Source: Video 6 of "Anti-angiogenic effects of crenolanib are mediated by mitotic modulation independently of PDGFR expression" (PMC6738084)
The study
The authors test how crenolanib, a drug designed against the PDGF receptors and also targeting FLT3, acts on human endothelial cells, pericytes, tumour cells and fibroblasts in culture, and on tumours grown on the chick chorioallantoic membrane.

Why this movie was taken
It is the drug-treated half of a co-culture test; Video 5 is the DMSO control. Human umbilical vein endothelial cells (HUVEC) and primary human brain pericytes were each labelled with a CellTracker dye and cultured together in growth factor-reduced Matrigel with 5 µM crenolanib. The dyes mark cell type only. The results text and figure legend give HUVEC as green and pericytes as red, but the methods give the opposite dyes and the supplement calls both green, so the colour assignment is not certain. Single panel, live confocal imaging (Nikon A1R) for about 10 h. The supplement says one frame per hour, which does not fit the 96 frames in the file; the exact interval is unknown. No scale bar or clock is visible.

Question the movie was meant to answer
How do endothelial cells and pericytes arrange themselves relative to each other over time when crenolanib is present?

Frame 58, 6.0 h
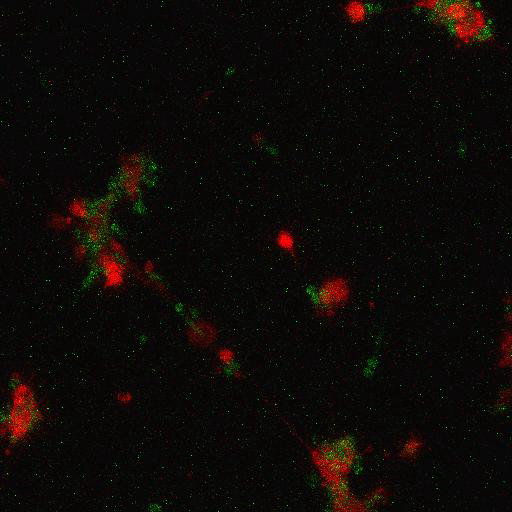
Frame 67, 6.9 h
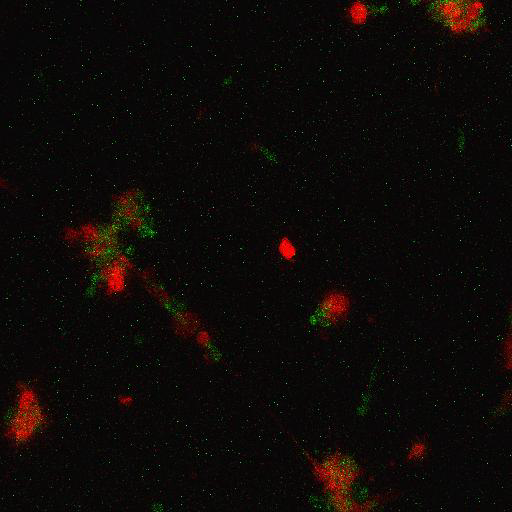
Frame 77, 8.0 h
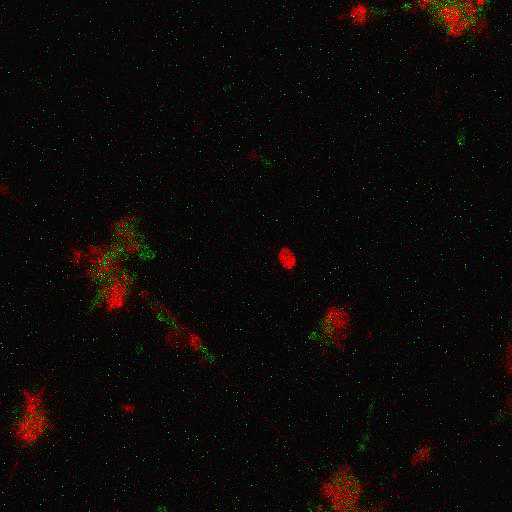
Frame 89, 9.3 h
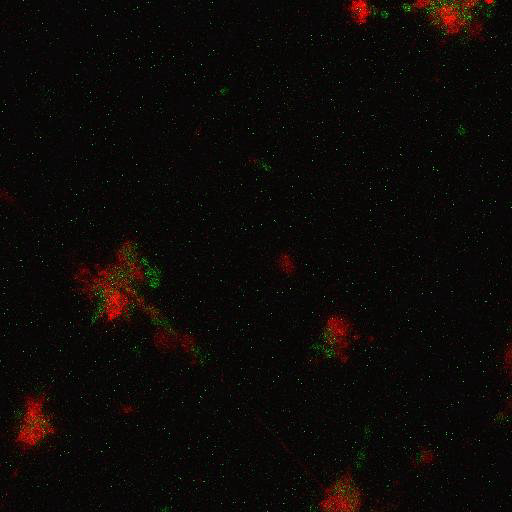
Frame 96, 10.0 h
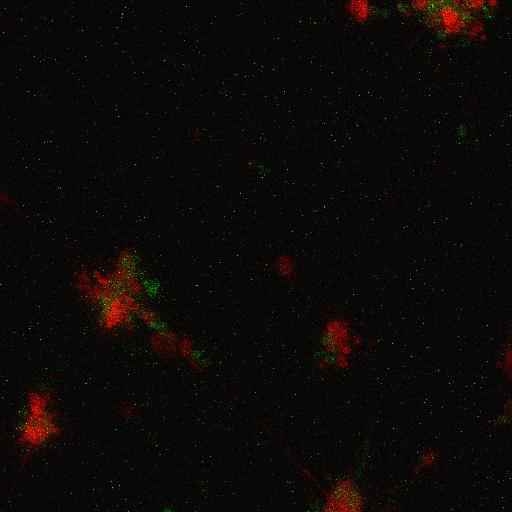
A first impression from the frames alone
Isolated cell loses much of its dye signal in one step, possibly membrane rupture. Seen: at 8.0 h this cell is near saturation, and at 8.2 h it is clearly dimmer with about the same oval outline. It never recovers, fades further to 10.0 h and puts out no more processes. The left cluster's bright cell, the lower-left mass and the column's tip cell show no matching drop between those two frames, so a general laser or bleaching step is unlikely. Notes 17 and 18 put such dimming down to focus or bleaching. Established: a retained cytosolic dye can leak quickly once the plasma membrane becomes permeable, while protein-bound dye stays. Inference: the cell may have lost membrane integrity about 2 h after its last probing process. A jump out of the focal plane is the main rival.

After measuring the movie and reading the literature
A lone cell suddenly loses half its dye
In a drug-treated co-culture, one isolated red-dyed cell lost about half its fluorescence between two consecutive frames without shrinking and never recovered, most likely because its membrane became leaky as it died, though this rests on one clear cell with no death marker.

One cell, one movie: that is the whole count. Leakage cannot be tested directly, because the files hold no impermeant DNA dye, death reporter or raw z-series.

The first reader's observation itself holds. The lone bright red cell between the left cluster and the double-labelled body dims abruptly between frames 77 and 78. Integrated signal falls 46%, a lower bound because some pixels were near saturation. Over its other 94 intervals the cell never changed by more than about 13%, so this step lies 15 standard deviations out. Its outline does not shrink and its edge stays equally sharp. None of the other 11 red regions measured matches it (0.87-1.09 against 0.54). The cell holds for about eight frames and then fades faster.

Loss of membrane integrity is the best reading, at about 70%, but it is inferred. Fast loss of mobile dye followed by slow loss of a bound fraction is what a leaky cell should show. The nearest opened paper sees rapid loss of cytosolic fluorescence in single macrophages minutes after permeability-dye entry (PMC5682879).

The first reader's main rival was a focal jump. The supplement states that the videos are maximum projections of z-series, which weakens it: the cell would have to leave the imaged depth or rotate. A 2 px field jump one frame before the step, with a 9% brightening of the cell, speaks for such a slip. Against it, 26 other jumps left no step in this cell, and whole-field sharpness did not change. Swelling, which would have supported lysis, is not established: the cell had been as large earlier.

Repetition is weak. A step search with time reversal gave three red drops and no rises in Video 6, but two of the objects are small and faint. The pericyte-only movies gave none above the cut, including the drug-treated one. Green steps in Video 2 were nearly as common backwards as forwards. The DMSO co-culture has one ambiguous case beside a moving fragment. A drug effect, or a rule about isolated cells or pericytes, therefore cannot be claimed.

The paper does not report this event. The co-culture is scored for arrangement and network length, and Fig. 1e appears to show another field. Death is reported in other assays without pericytes. What is left is modest: in these movies a cell may fade because it dies, and a viability dye would settle it.

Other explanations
(1) The cell slipped towards or beyond the edge of the imaged z-range, or rotated, after the jump at f77: about 15%. For: the jump one frame before; the f14 drop also follows a jump. Against: 26 other jumps of about 0.9 px or more gave no step in this cell (3-frame ratios 0.94-1.06), two of three drops following a jump is compatible with chance (p about 0.20), maximum projection, unchanged outline. (2) Dye loss or quenching without death (fragment shedding, chemical change): about 12%; no fragment is seen to separate, and nothing here excludes chemistry. (3) Global laser, gain, bleaching: under 2%; field red mean 13.77 then 13.79. (4) Encoding or splice artefact: under 2%; level persists 19 frames and only one cell changes. (5) Saturation can hide part of the drop but not create it.

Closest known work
Nearest: PMC5682879 (opened, passages): single macrophages in pyroptosis lose cytosolic GFP/tdTomato rapidly, starting 4-5 min after Sytox Blue entry. Same: rapid single-cell loss of cytosolic fluorescence. Differs: an independent permeability dye, a defined trigger, fluorescent proteins, macrophages. PMC5562680 (opened): permanent loss of fluorescence defines target-cell death in time-lapse; same readout, NK killing of MCF7. PMC10987646 (opened): NINJ1-dependent membrane rupture in ferroptosis; background only. PMC6738084 (source, opened): drug-induced death in other assays. What is left as new is only the setting, one isolated cell in a crenolanib-treated HUVEC-pericyte co-culture. A check's search gave no paper on crenolanib and pericyte lysis.

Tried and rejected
Global dimming, bleaching and splice checks negative. Defocus by edge sharpness, radial profile and whole-field sharpness negative. Jump-triggered loss: 1 of 27 jumps was followed by a step in this cell. Pre-lysis swelling not established. A mis-centred f77 value in a check was replaced. Step search in six movies with a time-reversed control: green events in Video 2 rejected as noise; the Video 5 f5 event ambiguous. The stricter search cannot detect events in the first few frames or on tracks shorter than nine frames, and a check's track counts are objects, not verified cells.

